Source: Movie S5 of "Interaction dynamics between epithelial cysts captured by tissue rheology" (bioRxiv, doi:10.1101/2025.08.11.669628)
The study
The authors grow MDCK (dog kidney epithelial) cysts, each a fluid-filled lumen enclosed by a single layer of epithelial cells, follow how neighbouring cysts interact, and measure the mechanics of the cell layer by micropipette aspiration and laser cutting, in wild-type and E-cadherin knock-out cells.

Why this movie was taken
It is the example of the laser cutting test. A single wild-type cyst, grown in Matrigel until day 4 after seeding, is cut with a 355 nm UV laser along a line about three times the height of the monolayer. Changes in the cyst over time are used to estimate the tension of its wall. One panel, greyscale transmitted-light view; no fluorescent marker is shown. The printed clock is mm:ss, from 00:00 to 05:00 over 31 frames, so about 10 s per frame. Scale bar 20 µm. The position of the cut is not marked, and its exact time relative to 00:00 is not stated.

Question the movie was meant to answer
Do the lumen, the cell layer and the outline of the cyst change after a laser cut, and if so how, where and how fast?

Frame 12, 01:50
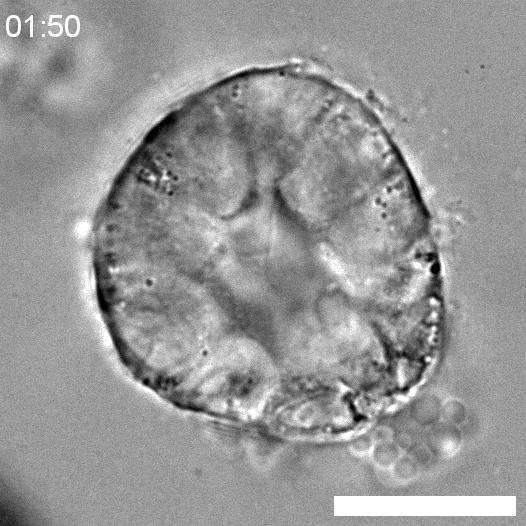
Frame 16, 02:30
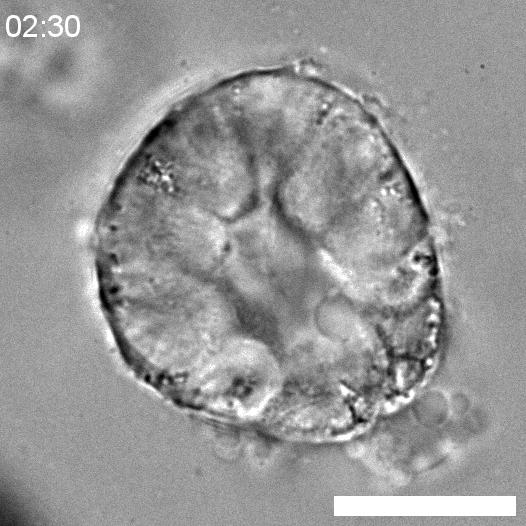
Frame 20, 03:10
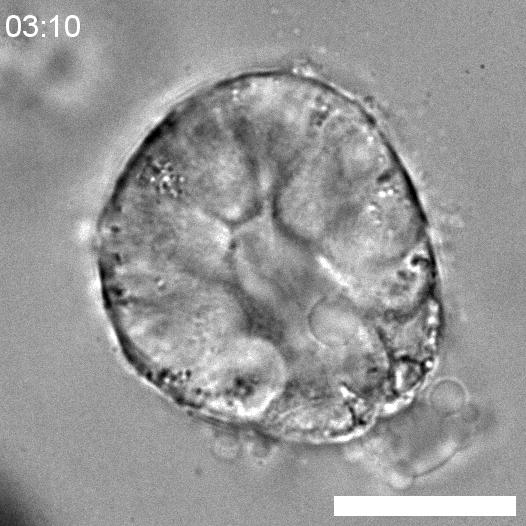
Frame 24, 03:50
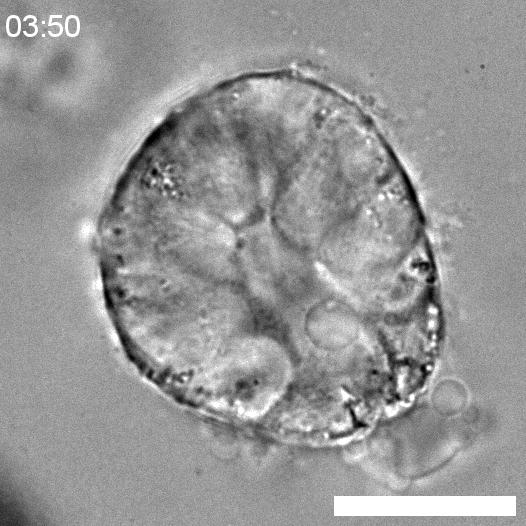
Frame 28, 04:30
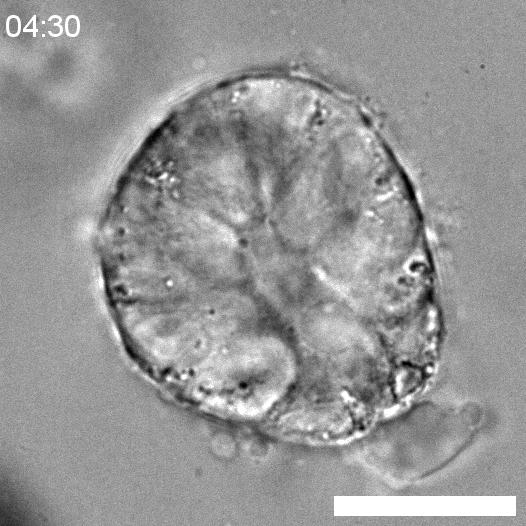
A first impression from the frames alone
A cluster of separate blebs gives way to one large thin-edged sac. Seen: several separate pale spheres stand outside the damage up to about 02:00. From 02:10 their outlines fade and a thin arc appears, which lengthens into the boundary of a sac about 12–13 by 8 µm by 05:00. Inference: blebs may have fused, or a sheet such as basement membrane may have been lifted around them. The sac would hold only roughly 400 µm³ if its depth equals its width, a few per cent of the lumen fluid lost, so it cannot store most of the outflow. Focus drift affects sharpness but does not easily explain separate spheres becoming one continuous contour.

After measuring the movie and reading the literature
Wound blebs give way to one smooth edge
In one laser-cut hollow ball of kidney cells, most of the separate bubbles beside the wound lose their outlines and a single smooth curved edge grows around about the same area over three minutes, but one unlabelled focal plane cannot show whether the bubbles merged.

First, the limits. This is one event in one cut cyst, in one focal plane without a label. The tests needed to show fusion (membrane dye, z-stack, a second cyst) cannot be run here, and one check went against the simple reading: a small focus-like step at frames 12-13 comes just before the bubbles disappear.

When the cyst is cut, cells at its lower right become granular and rounded blebs stand outside them within 30 s. Up to frame 13 (02:00) many round outlines are resolved, of radius 0.8-2.4 µm. Most are lost in frames 13-15. At frame 14 a dark wedge appears between two neighbouring spheres and lengthens into a smooth arc: 1.5 µm at 02:10, 3.7 at 02:30, 5.6 at 03:10 and 8.7 at 05:00. Along the path of the frame-20 arc, a dark line covers 0-15% in frames 6-13, 52% at frame 15 and all of it from frame 19; a blank area gives 0%. The change is therefore real.

'One large sac' claims more than is seen. The footprint does not grow (81 µm² at frame 13, 73 at frame 31, by hand). At least two spheres remain beside the arc at the end, and a bright blob persists to about frame 26. Only the outer edge is a clean line, so closure is inferred.

Focus matters at both ends: steps at 12-13, 25-26 and 28-29, the last with a jump in arc length. Yet the spheres are still resolved in frame 13, and during frames 14-20, when most of the arc forms, the left wall shows no step and two blebs under the lower wall stay resolved. Global defocus is unlikely; local movement in depth is not excluded.

I put coalescence of injured cells' blebs at about 40%, depth change at 30% and a surrounding matrix sheet at 27%. Coalescence has a budget problem: visible spheres hold 73-129 µm³ and 172-198 µm² of membrane, against about 365 µm³ and 260 µm² for a sac as deep as wide. As the first reader said, the sac is small, about 3% of a lumen of roughly 12,000 µm³, so it does not store the outflow.

The authors show both states in Fig. 3E, the late one also in Fig. S5C, and reuse the cyst in Fig. 4A, without comment in the panels or in the text searched. The nearest paper opened uses the same drainage assay and, in the passages read, mentions no blebs; ballooning of dying cells is well known. What is left is a description of one case.

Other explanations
1. Depth change (about 30%; raised after the last check): spheres leave the plane and an existing larger edge comes into focus. FOR: single plane; focus-like steps at 12-13, 25-26 and 28-29, the last with a jump in arc length; dark-to-bright reversals of spheres; blob persists to about frame 26. AGAINST: the spheres are still resolved in frame 13 after the first step; the arc spreads from 7% to 100% of its path over frames 14-19 while the left wall shows no step and two blebs under the lower wall, roughly 18-21 µm away, stay resolved. That rules out one global defocus, not local tilt or movement of the blebs.
2. A sheet (basement membrane or Matrigel interface) around the blebs is revealed or pushed taut as they collapse (about 27%). FOR: unchanged footprint; bright halo round the cluster in frames 9-13; shortfall in membrane and volume. AGAINST: no continuous dark line on the later path in frames 6-13; it starts locally and spreads.
3. Blebs burst or retract and another bleb fills the space (about 3%): nothing specific for it.
4. Splice, compression or lateral drift: below 1%; drift 1 px or less, gradual change.

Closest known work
Nearest opened: PMC12238380 (passages): same laser drainage of MDCK cysts, reporting lumen volume and a pressure of 65 Pa; no wound blebs or sac in the passages found. What is left as new is only the description of bleb outlines giving way to one arc outside the wound, in one cyst.
PMC9754625 (passages opened): dying macrophages keep large plasma-membrane balloons when rupture is blocked. Same: thin-walled ballooning of dying cells. Differs: pyroptosis with drug or knockout; no merging of separate blebs in the passages found.
PMC10753850 (passages opened): bleb and vesicle commentary; vesicle-to-cell fusion, not bleb-to-bleb.
PMC10657445 (opened by keyword): no match.
PMC4480731 (abstract only): UV-induced nuclear gas bubble; different origin.
PMC8293990 (abstract only): swelling and blebbing in pyroptosis.
Ten title-and-abstract searches found no bleb cluster becoming one sac beside a cut cyst; this is weak evidence of absence.

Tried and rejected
Automatic circle counting gave 6-10 circles in every frame, including false hits along the cyst wall, and missed obvious spheres: it shows no fall in number and was not used, so the loss of spheres rests on inspection and hand-drawn circles. A first arc finder locked on to the scale-bar edge; replaced by backward tracing and a fixed-path test. Outer-extent threshold was unstable before frame 18; not used. Growth beyond the cluster footprint: tested, not found. My earlier statement that focus was steady through the loss of spheres was wrong: a check finds a step at frames 12-13.

